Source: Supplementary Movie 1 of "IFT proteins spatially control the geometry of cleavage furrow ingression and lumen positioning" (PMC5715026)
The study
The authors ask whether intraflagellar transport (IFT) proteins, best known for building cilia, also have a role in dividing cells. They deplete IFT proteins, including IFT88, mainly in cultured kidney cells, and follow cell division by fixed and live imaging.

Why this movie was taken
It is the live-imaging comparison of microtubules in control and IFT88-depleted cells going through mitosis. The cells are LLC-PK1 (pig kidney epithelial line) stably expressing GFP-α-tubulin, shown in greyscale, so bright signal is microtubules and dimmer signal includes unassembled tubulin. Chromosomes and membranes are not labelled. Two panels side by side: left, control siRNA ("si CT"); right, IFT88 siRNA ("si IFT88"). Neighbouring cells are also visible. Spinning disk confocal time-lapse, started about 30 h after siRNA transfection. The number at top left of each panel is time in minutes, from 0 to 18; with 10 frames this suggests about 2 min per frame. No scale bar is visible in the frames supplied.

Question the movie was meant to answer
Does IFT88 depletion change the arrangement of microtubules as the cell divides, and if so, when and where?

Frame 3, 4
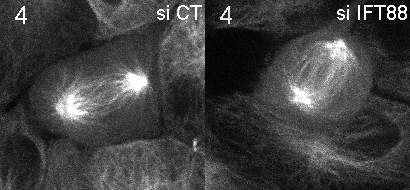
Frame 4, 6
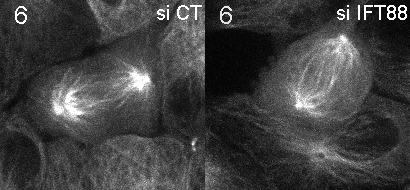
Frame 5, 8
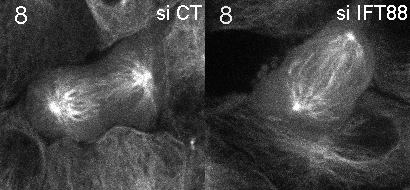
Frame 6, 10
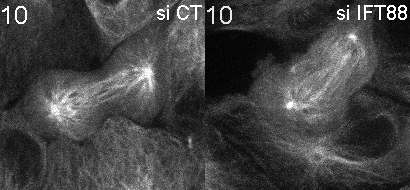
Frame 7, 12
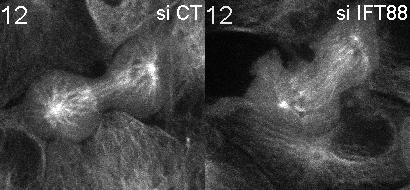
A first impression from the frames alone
Polar tubulin is lost early while midzone compaction is late: the two programmes come apart. Seen: the depleted cell reduces its bright polar arrays to small foci by clock 6, a state the control approaches only by about clock 10. Its interpolar fibres nevertheless stay in a broad barrel through clock 12 and compact at clock 14, after the control. Known: mitotic exit normally coordinates kinetochore-fibre loss, aster regrowth and midzone bundling. Inference: opposite timing shifts in one cell do not fit a uniform delay. IFT88 loss could impair delivery or stabilisation of microtubules at poles and midzone while mitotic exit itself proceeds on time. One cell pair and possible tilt or focus differences limit this.

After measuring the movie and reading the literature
One depleted cell loses outer pole microtubules early
In one of one dividing kidney cell depleted of IFT88 in this movie, the bright microtubules at the spindle poles, mainly those on the outer side, fade about four minutes sooner than in the single control cell while the microtubules between the poles stay spread out longer, but the one other live pair does not clearly show the early fading.

What is missing comes first: the claim needs many cells aligned to chromatid separation, z-stacks and a rescue, and none can be run here. The one repeat that could be tested, Movie 3, does not clearly show the polar half.

When a cell leaves mitosis it shortens the fibres that pull chromosomes, keeps or regrows asters, and gathers the fibres between the chromosomes into a tight midzone. The reader saw these come apart in an IFT88-depleted cell: poles early, midzone late. In 1 depleted cell against 1 control, the description holds. Bright polar area halves at about 5.3 min against 9.7 min, a measure not affected by early clipping, and neighbours do not bleach. Midzone spread lags by about 3-6 min. Matching by spindle length does not remove the difference (682 against 993; 156 against 692).

The polar change is narrower than stated. Signal on the outer side of the poles falls to 0.19 of start by clock 8, against 0.72 in the control, but signal on the chromosome side falls alike in both cells (0.69, 0.66), and the bright core hardly changes by clock 8. Relative to local cytoplasm the gap at clock 6 is small. So what is seen is weak anaphase asters, not shown loss of kinetochore fibres.

Movie 3 is mixed. At similar chromatid separation the depleted poles have less bright area (354/104 against 598/429) but only slightly less summed signal; at 15 min they have more than the control. Its midzone is marginally broader at 10 min and broader at 15 min, agreeing weakly. Fixed depleted anaphases have bright poles by eye, unquantified.

The midzone half is the paper's own finding, with delayed Aurora B/MKLP2 as the proposed cause. The polar dimming is printed in Fig. 1e, the same cell pair, and I found no comment on it. IFT88 lies at anaphase poles, aids NuMA at fibre minus ends, and its loss is reported to thin mitotic asters (the 2011 primary paper was unavailable). Weak asters here would be a later case of that known kind.

Cause is untested. The depleted cell is rounder and blebs, and the Methods do not say whether a plane or projection is shown. I put about 65% on ordinary cell, geometry or optical difference for the polar half, and 17% on a real anaphase astral role. Polar tubulin scored against chromatid separation in the existing fixed cells and degron line would settle it.

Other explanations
Uniform delay or advance of mitotic exit: against in this pair, poles lead by about 4 min and midzone lags by 3-6 min, also at matched spindle length; 10%. IFT88 needed to keep or regrow asters in anaphase: fits the outer-side loss and the published astral and NuMA roles; against, Movie 3 clock 15 and the fixed images; 20-25%. Early loss of kinetochore fibres: against, the inward fan declines alike in both cells, but fibres were not identified individually and chromosomes are unlabelled; 5-10%. Tubulin moved from pole to midzone polymer: midzone stays brighter as poles fall, but volume is not sampled; 20% as a contributor. Tilt or fibres out of plane: depleted cell rounder, early spindle looks shorter (34 against 49 px), foci stay sharp and final lengths match; 30% as a contributor. Clipping or display scaling: largely excluded by thresholded areas; 5%. Bleaching: excluded, neighbours do not dim. Unhealthy or photodamaged cell: blebs visible from about clock 4-8, not excluded; 10%. Contributions overlap and do not sum to 1.

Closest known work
Nearest opened besides the source: PMC6635507 (opened by keyword): IFT88 needed for NuMA at k-fibre minus ends and re-anchoring, same cell line, before anaphase; it also states that IFT88 helps form astral arrays. Differs: no anaphase time course of polar tubulin in the passages read. PMC5715026 (source, opened): same midzone broadening and late narrowing; no polar timing found. PMC4605505 (opened by keyword): restates that lack of Ift88 stops astral microtubules forming in mitosis; own data on migration. PMC11901018 (opened by keyword): review, loss and shortening of astral microtubules. PMC3073523, Delaval 2011, the primary source for that: not available, so whether it shows anaphase is unchecked. PMC8500333 (abstract only): normal compaction of the central spindle in human cells. Left as new: only that outer polar signal falls early in anaphase while midzone narrowing is late, in 1 of 1 cell.

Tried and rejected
Integrated polar intensity alone: early frames clip, so thresholded areas were used. Midzone FWHM: jumps between bundles, so weighted spread was used. Movie 3 control at clock 5: chromatids one merged blob, so no matched comparison there and no fall could be aligned. Movie 3 chromosome-ring areas (area >120 at clock 10: 3403 depleted, 1757 control, against the claim; area >cytoplasm +60: 703 against 1239, for it) mix pole and midzone and differ in background, so a polar-side measure was made. Movie 3 midzone spread at clock 20 depends on the baseline (19.4 or 2.8 in control) and was not used. K-fibre loss as the cause: not supported by the inward fan. Searches for IFT with anaphase or telophase asters found no matching report.

